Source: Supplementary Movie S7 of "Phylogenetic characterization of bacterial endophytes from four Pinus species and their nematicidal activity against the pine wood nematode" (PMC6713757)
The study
The authors isolate bacteria living inside needles, stems and roots of four pine species in Korea, make ethyl acetate extracts from their cultures, and test these in vitro on eggs, L3/L4 juveniles and adults of Bursaphelenchus xylophilus, the nematode that causes pine wilt disease.

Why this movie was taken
It is the solvent control (control 2) of the juvenile assay. L3/L4 nematodes (average length 208 µm) were treated with the solvent used to dissolve the extracts, 3% DMSO in methanol, without extract. The other movies of the assay show water, abamectin (a commercial nematicide) and two bacterial extracts. In the assay, 10 µl of extract was added to 90 µl of water holding 100 nematodes in 96-well plates. The movie was taken 24 h after treatment. Single panel, grey-scale microscope view, no fluorescent marker. Seven frames; the printed clock runs from 00:00 s to 00:06 s, so about 1 s apart if evenly spaced. Scale bar 100 µm.

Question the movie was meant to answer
What state are the juveniles in after 24 h in the solvent alone, judged by their movement and posture?

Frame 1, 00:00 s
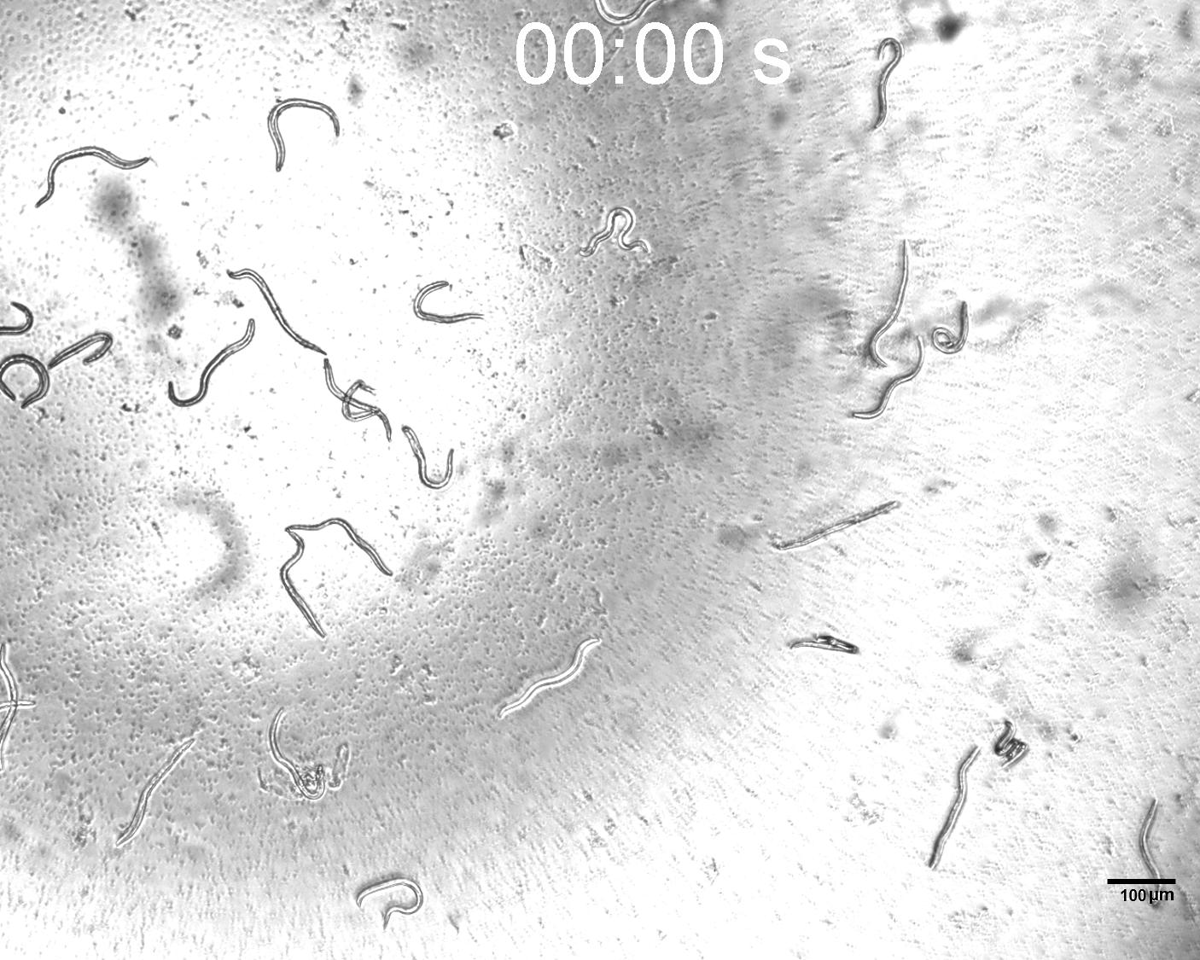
These are third- and fourth-stage juveniles of the pine wood nematode, lying in a well 24 h after addition of the solvent alone. Each is a fluid-filled tube under pressure, wrapped in an elastic cuticle. In the model nematode C. elegans, excitatory cholinergic and inhibitory GABA-releasing motor neurons together alternate contraction of dorsal and ventral body-wall muscle, which sends bends along the body (PMC7986531). Posture and movement therefore report on nerve, muscle and body-wall integrity together.

The control asks whether DMSO and methanol disturb this system by themselves. If the solvent was added like the extracts, one part in ten, the juveniles started in roughly 10% methanol and 0.3% DMSO. Narcosis is a real possibility: about 4% methanol halves the locomotion of C. elegans within 15 min, although part of that effect fades within 2 h (PMC12005522). Abamectin, by comparison, is known to open glutamate-gated chloride channels and silence nerve and muscle.

Most juveniles here hold marked bends: hooks, U shapes, S-shaped waves and tight coils, with some bodies crossing. A few, outside the shaded ring of the field, are nearly straight. The bodies in focus have smooth, continuous outlines, with no obvious rupture or collapse. The varied curvature fits animals caught at different phases of active bending, but paralysed or dead worms can also stay curved, so posture alone cannot establish that they are alive and moving.

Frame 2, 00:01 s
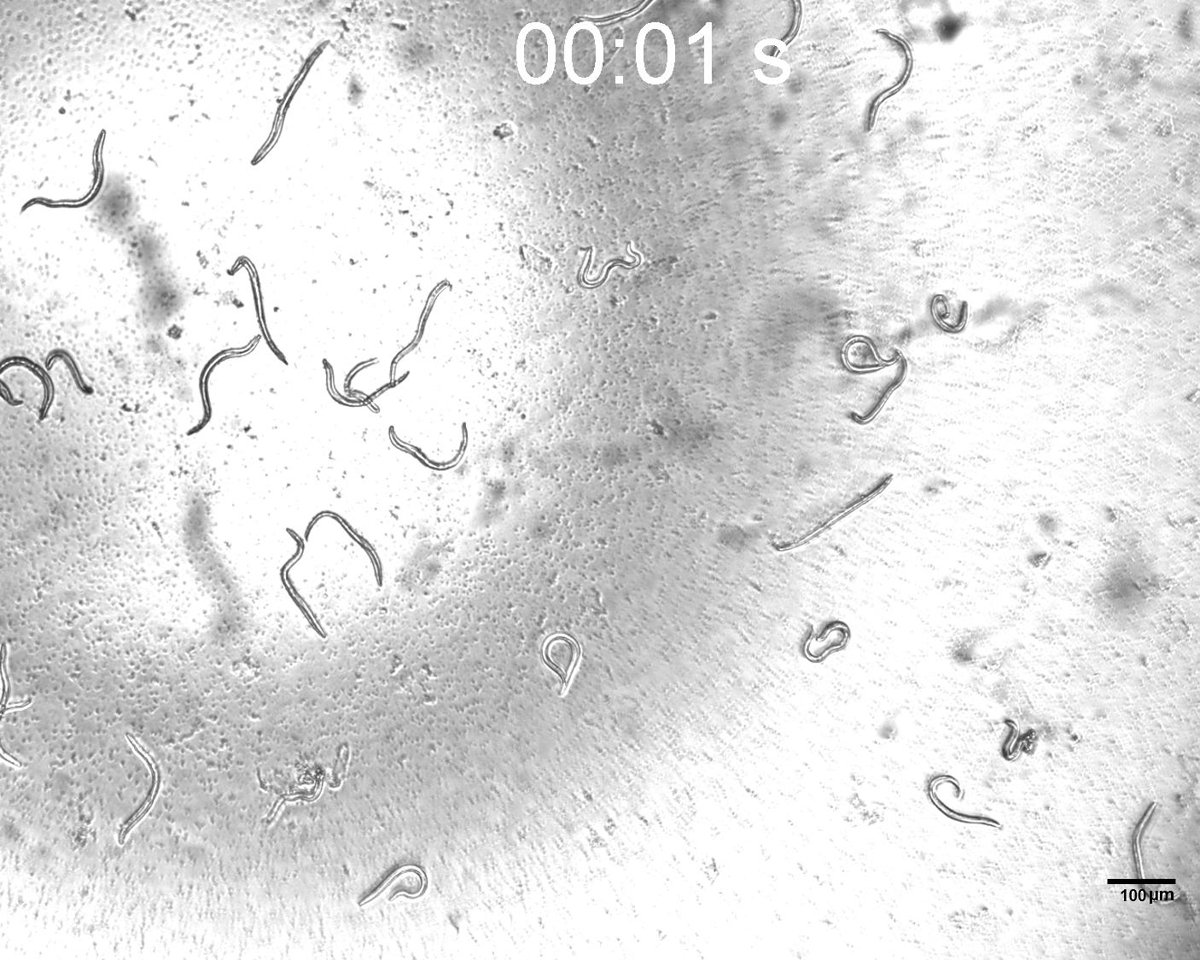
The juveniles are alive and bending actively, so nerve, muscle and body wall still work together after 24 h in the solvent. Within about a second, a U-shaped animal has nearly straightened, a shallow S has closed into a loop, and a hooked juvenile has swung into an open curve, while the debris around them stays put. Fluid drift could carry or turn bodies but would hardly refold each one differently; this needs muscle contracting on one side and relaxing on the other, then switching. Even an out-of-focus body changes from an arc to a shallow S, probably a juvenile moving at another depth.

Straightness alone is not paralysis here: one nearly straight peripheral juvenile has curled into a hook, though another has only tilted slightly. Any methanol narcosis is therefore not a general block, but one-second sampling cannot reveal bending frequency or wave direction, so mild slowing remains possible.

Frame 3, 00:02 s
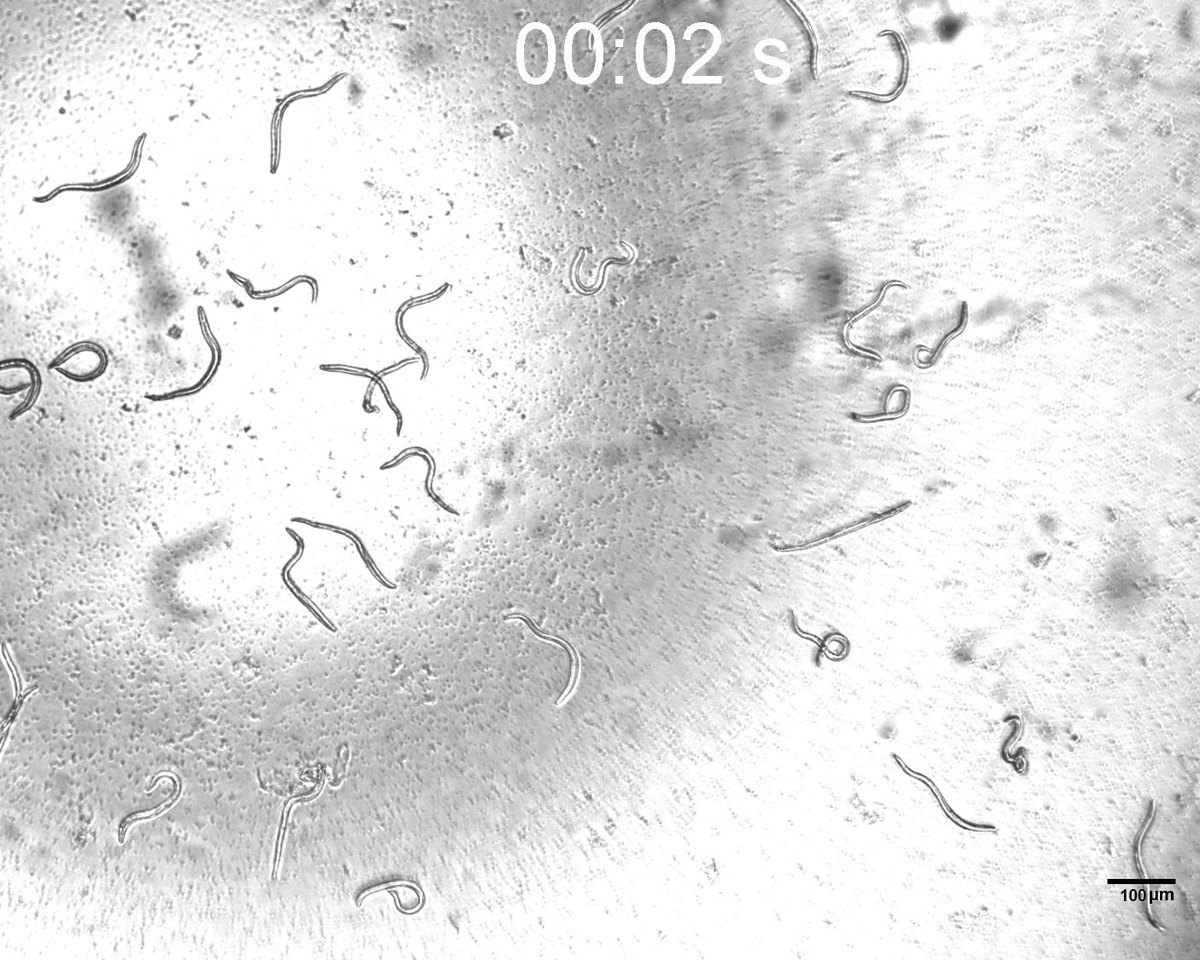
The juveniles keep reversing and redistributing their bends, so the solvent has left them able to drive both dorsal and ventral muscle. Cuticle recoil alone could help a loop open, as in the animal that relaxes from a closed loop to a broad C, but it would not carry a body past straight. One U-shaped juvenile now has an arch curving the opposite way along part of its body, which points to contraction of the opposing muscle. Nearby, a hooked juvenile closes into a teardrop loop while a curled one elsewhere extends into a shallow S. Most stay roughly where they were, as expected of nematodes thrashing in water with little to push against.

Activity is uneven. One almost straight juvenile outside the shaded ring only swings about one end. A kinked juvenile nearer the centre of the field barely changes shape, while the one beside it does bend. The two quiet animals may be resting, partly stuck or mildly affected by methanol, and three frames cannot separate these.

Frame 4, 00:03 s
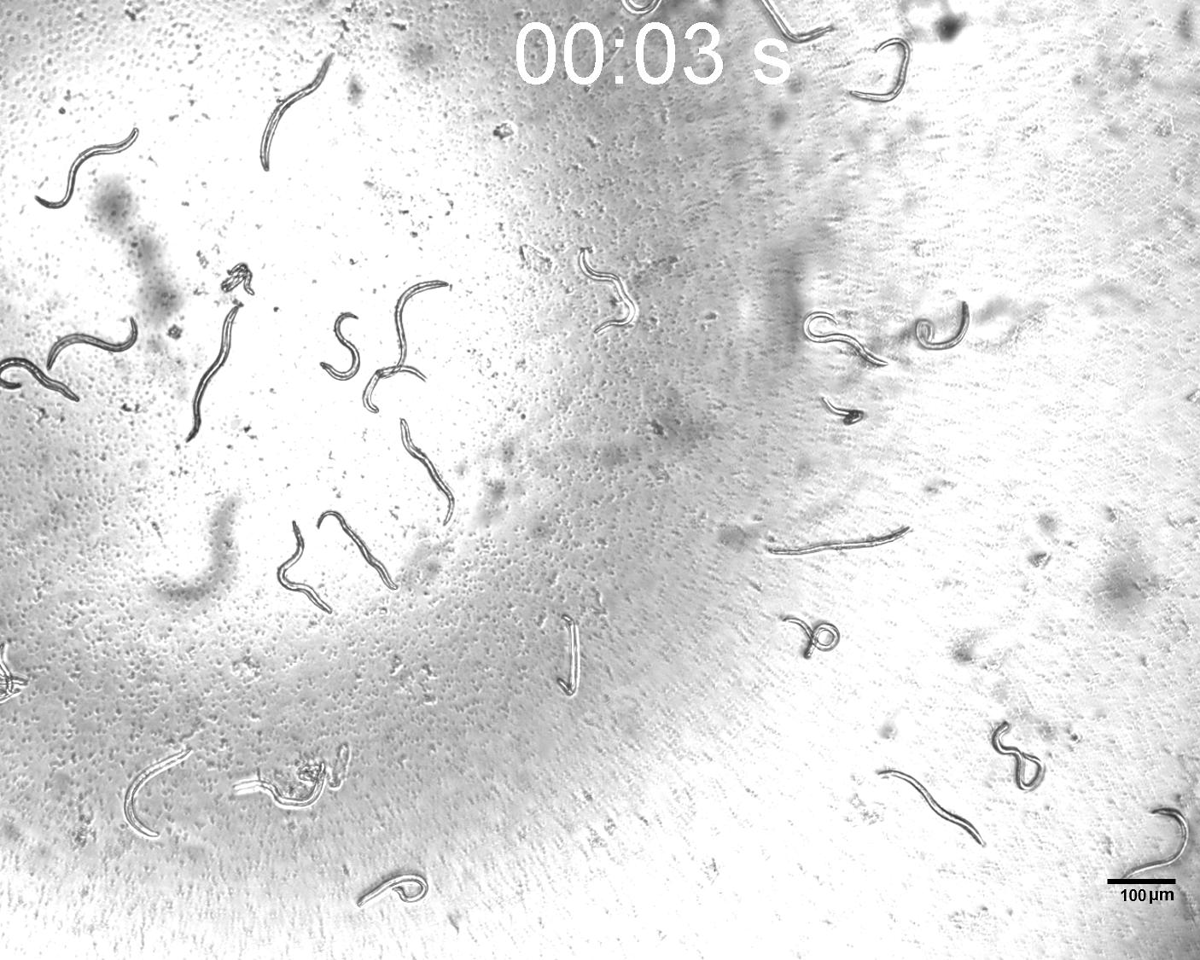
The juveniles sustain full-amplitude bending into a fourth second, and the reversal of body curvature is now clearer. The out-of-focus juvenile has swapped an arc open to one side for one open to the other while staying in place, and the teardrop loop has unfolded into an S whose far end hooks the opposite way. Both changes are best explained by dorsal and ventral muscles taking turns, although a rigid body rolling over could mimic the first.

Bending also rearranges contacts: among the crossed juveniles, one now lies free as a compact S while two bodies still overlap. Two strongly curved animals have extended into shallow waves, whereas a wavy one has folded into a tight knot. Another now looks much shorter, probably because it tilted out of the focal plane.

Two animals that had looked stiff now respond. The kinked juvenile, unchanged for two seconds, flexes its long straight arm into an S, so its kink was not a rigid set. The almost straight peripheral juvenile also bends slightly, though its movement remains small. Two looped animals change little; they could be slow, or sampled at similar phases of their bending cycle.

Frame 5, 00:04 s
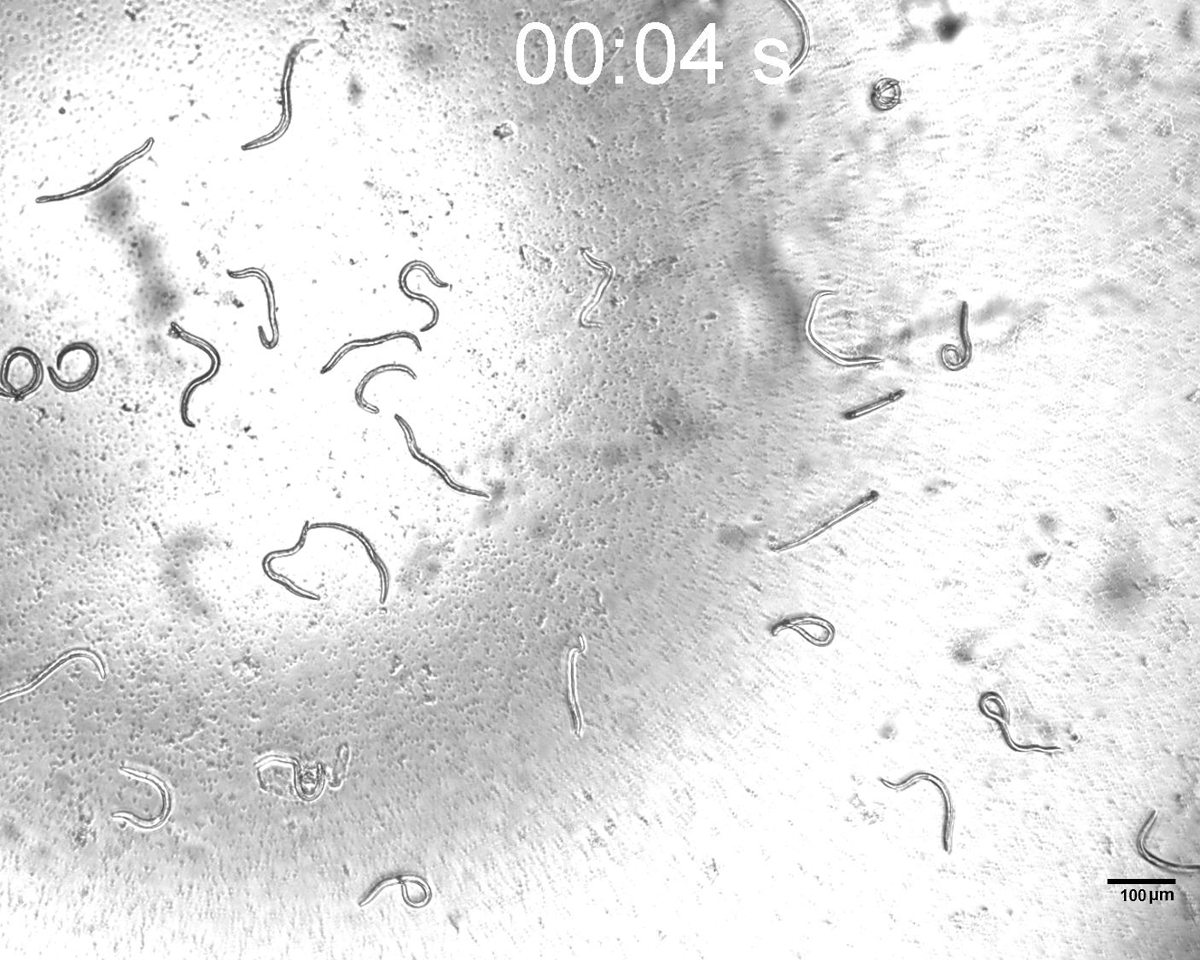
The juveniles still switch between strong flexion and extension in the fifth second, so their muscles show no obvious fatigue or locked contraction. Next to each other, a wavy juvenile and an arched one have both wound into rings, while a wavy neighbour has almost straightened and a nearly straight one has taken up an S. The tight knot has opened into a double-hooked body, showing that this coiling was reversible rather than a fixed spasm.

Within the shaded ring, an in-focus C has reversed its curvature almost in place, and the out-of-focus juvenile has flipped again. Rolling could mimic either, but repeated reversals alongside clear refolding favour alternating dorsal and ventral contraction. The crossed pair has separated, so that contact was temporary.

The kinked juvenile keeps moving: its free arm sweeps outward and its body forms one broad hook. The peripheral straight juvenile again mainly swings and looks shorter, probably tilting in depth. One looped animal barely changes, so slower individuals remain possible.

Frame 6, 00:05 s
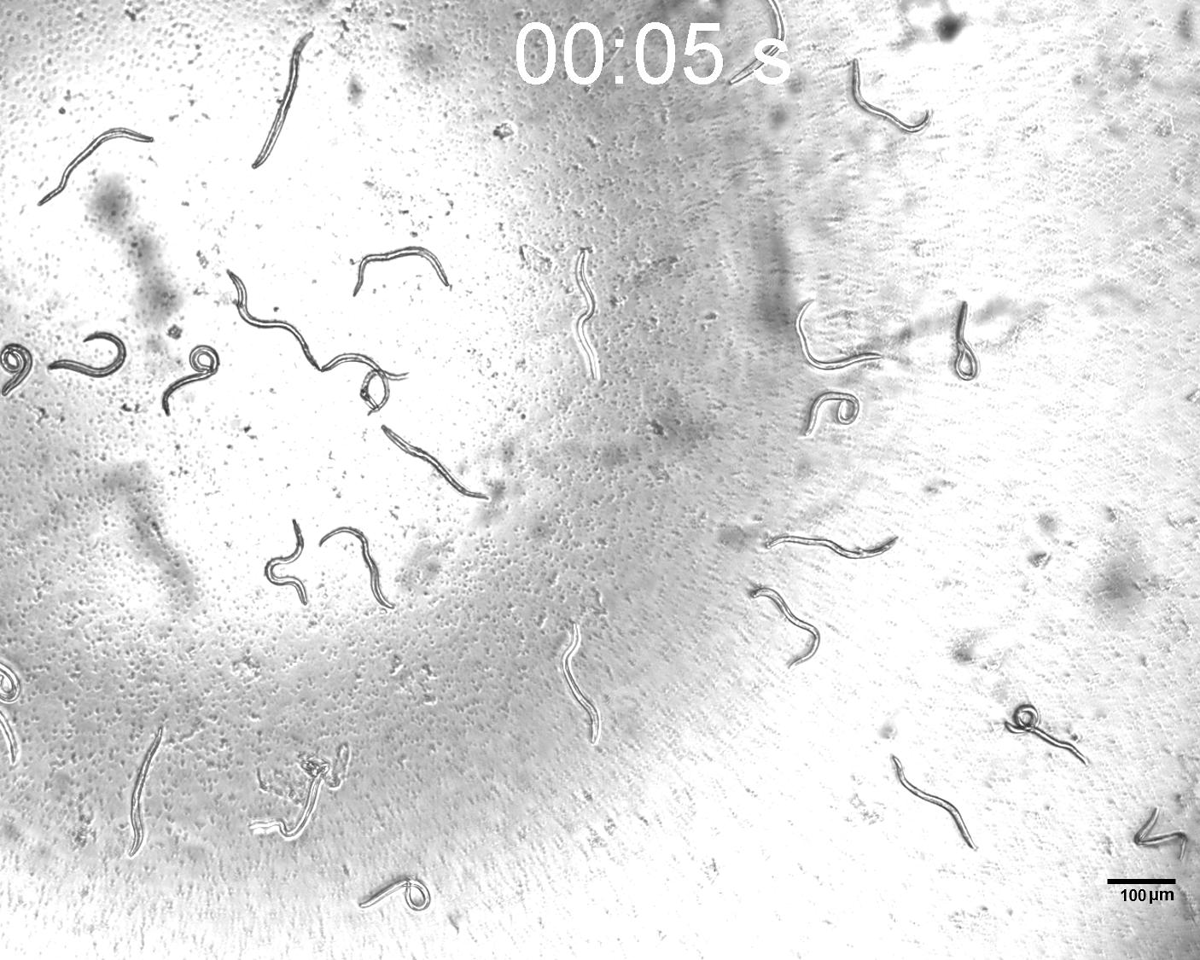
The juveniles have not settled into any fixed posture, and the evidence for partial paralysis weakens. The long straight juvenile outside the shaded ring now takes up a clear S, so its earlier stiffness was probably a pause, a bending phase or a tilt in depth, not loss of muscle control. A neighbour that lay as a short rod a second ago has curled into a hooked loop, so the rod was probably a body seen foreshortened. Nearer the centre, the kinked juvenile has folded its midbody into a near hairpin.

Coiling also proves reversible. A juvenile rolled into a compact ball has opened into a hook, one of the paired rings has partly uncoiled while its partner has wound tighter, and a nearby S has closed a loop at one end only. Such one-ended flexion suggests that muscle along different body regions is activated separately. Elsewhere, an arched C has almost straightened, and neighbouring animals have made new contacts as they bend.

A few still change little, including a looped juvenile near the lower edge of the field and a nearly straight one toward the centre. They could be resting or slowed.

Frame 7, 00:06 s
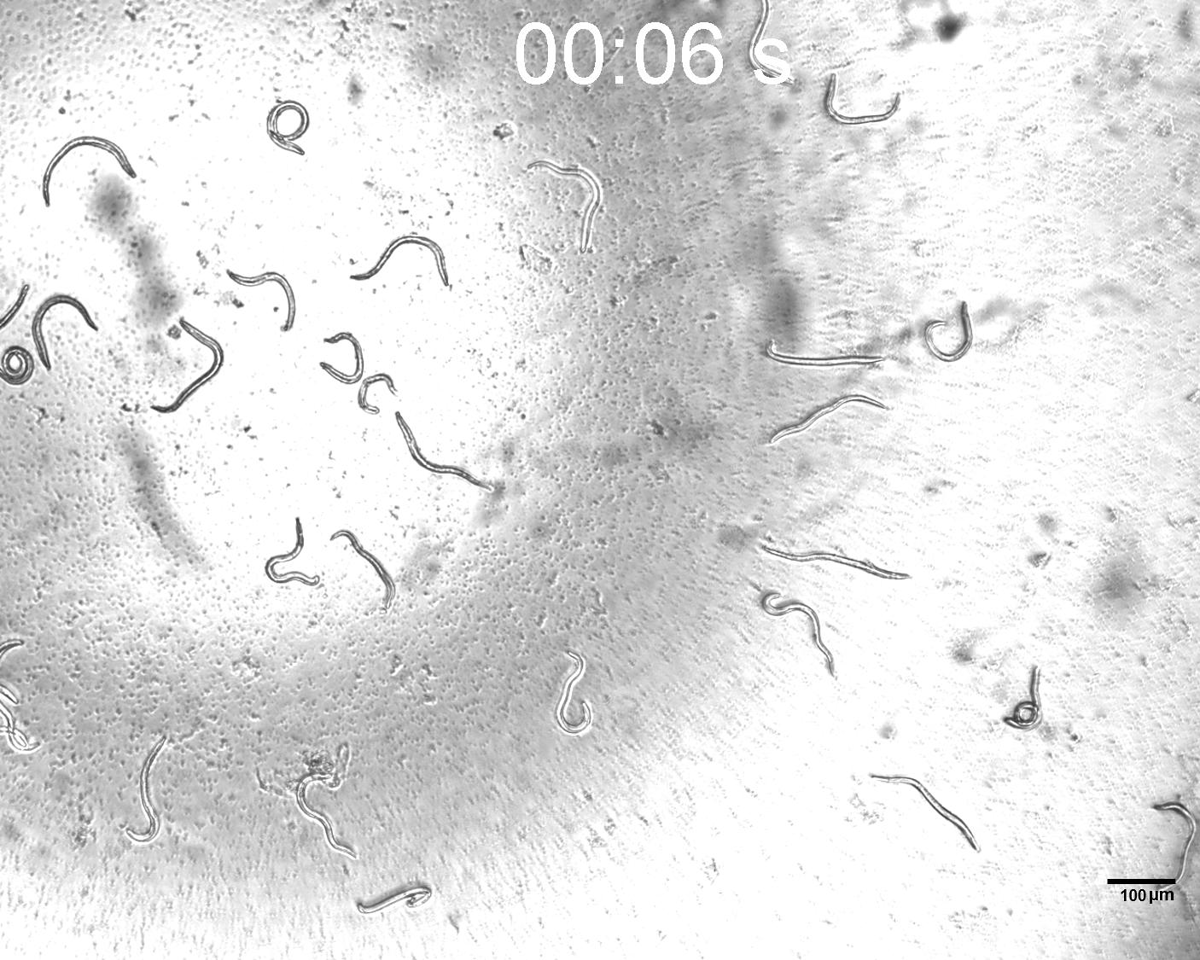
The juveniles are still coiling and uncoiling freely in the last sampled second, so their neuromuscular system works after 24 h in the solvent alone. A gently bowed juvenile has wound into a ring, while a spiral-ended one outside the shaded ring has unwound into a shallow wave and its C-shaped neighbour has almost straightened. Bodies that were touching near the centre have separated into an S and two C shapes, which argues against lasting entanglement.

The slowest animals respond too. The looped juvenile near the lower edge of the field now looks like a narrow hairpin, having either closed its loop or rolled edge-on, and the kinked one has again swung its free arm sideways. Pausing therefore explains their quiet spells better than paralysis. The nearly straight central juvenile has only bent more deeply, so individual slowing remains possible.

If extract-treated juveniles lie still at the same solvent dose, solvent alone would not readily explain it. Mild methanol narcosis is not excluded; that needs bend rates compared with the water control.

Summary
Each juvenile is a pressurised tube that bends when muscle contracts on one side and relaxes on the other, under motor-neuron control. That mechanism is known from other nematodes. Bodies that could be traced end to end were mostly about 210 µm long, matching the stated average. At 0 s, the hooks, waves and coils could still have belonged to dead animals. By 1 s, many juveniles had refolded independently while the debris stayed put, so they were alive. Between 2 and 3 s, curvature reversed in several bodies: a teardrop loop opened into an S, and an out-of-focus animal swapped the side of its bend. Passive recoil does not readily explain such reversals. From 4 to 5 s, tight knots and balls opened and other bodies wound into rings, so the coiling was not a locked spasm. The stiff-looking animals also moved: a kinked juvenile flexed from 3 s and the long straight peripheral one bent clearly by 5 s. At 6 s, an almost straight animal wound into a ring. Most animals bent in place, with little net travel and no sign of collapse or fatigue.

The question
After 24 h in solvent alone, the juveniles are alive, flexible and strongly motile. Their postures change constantly, and a straight body is usually a passing phase. No whole in-focus body stays in place through all seven frames, whereas in the abamectin movie nearly every body does, as a gentle curve. From one second to the next, 5 to 6% of the field changes here, 6 to 7% in the water movie and about 0.1% in the abamectin movie. The authors count 95% alive in this control; with roughly 25 animals in view, seeing no dead one is compatible with that.

The movie answers the question clearly for survival and the absence of general paralysis. It answers only partly whether the solvent is harmless. The similarity to water rules out gross slowing, but steps of about 1 s are too long to give bend rates. About 4% methanol halves the locomotion of C. elegans within 15 min, with partial recovery by 2 h (PMC12005522), so these juveniles may have tolerated or recovered from the dose, or methanol may have evaporated. Long-term damage, feeding and development are not tested.

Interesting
First, several juveniles pivot about one nearly fixed end, including one beside a debris clump and a looped one (both 0 to 6 s) and the straight peripheral one (0 to 4 s). Animals in the water movie do the same, so this needs no solvent effect. The end may adhere to the bottom or debris, or may simply move less. Confidence is high that it occurs, low on the cause. Fast, high-magnification imaging that identifies head and tail, in coated and uncoated wells, would test this.

Second, tight coils recur, including a multi-turn spiral at 6 s. The water movie also shows rings and coils, so they are probably normal postures in liquid; a methanol effect on their frequency is still possible. Coil frequency and duration could be scored blind in water, DMSO alone, methanol alone and the mixture.

Third, one juvenile holds a kinked posture unchanged for 2 s, then flexes from 3 s and folds its midbody into a near hairpin by 5 s, always bending to the same side there. A pause followed by renewed bending explains this more simply than damaged muscle, but seven frames do not show whether it can bend the other way. Confidence is low, since it is one animal. Following it for minutes, then after transfer to fresh water, would separate these.

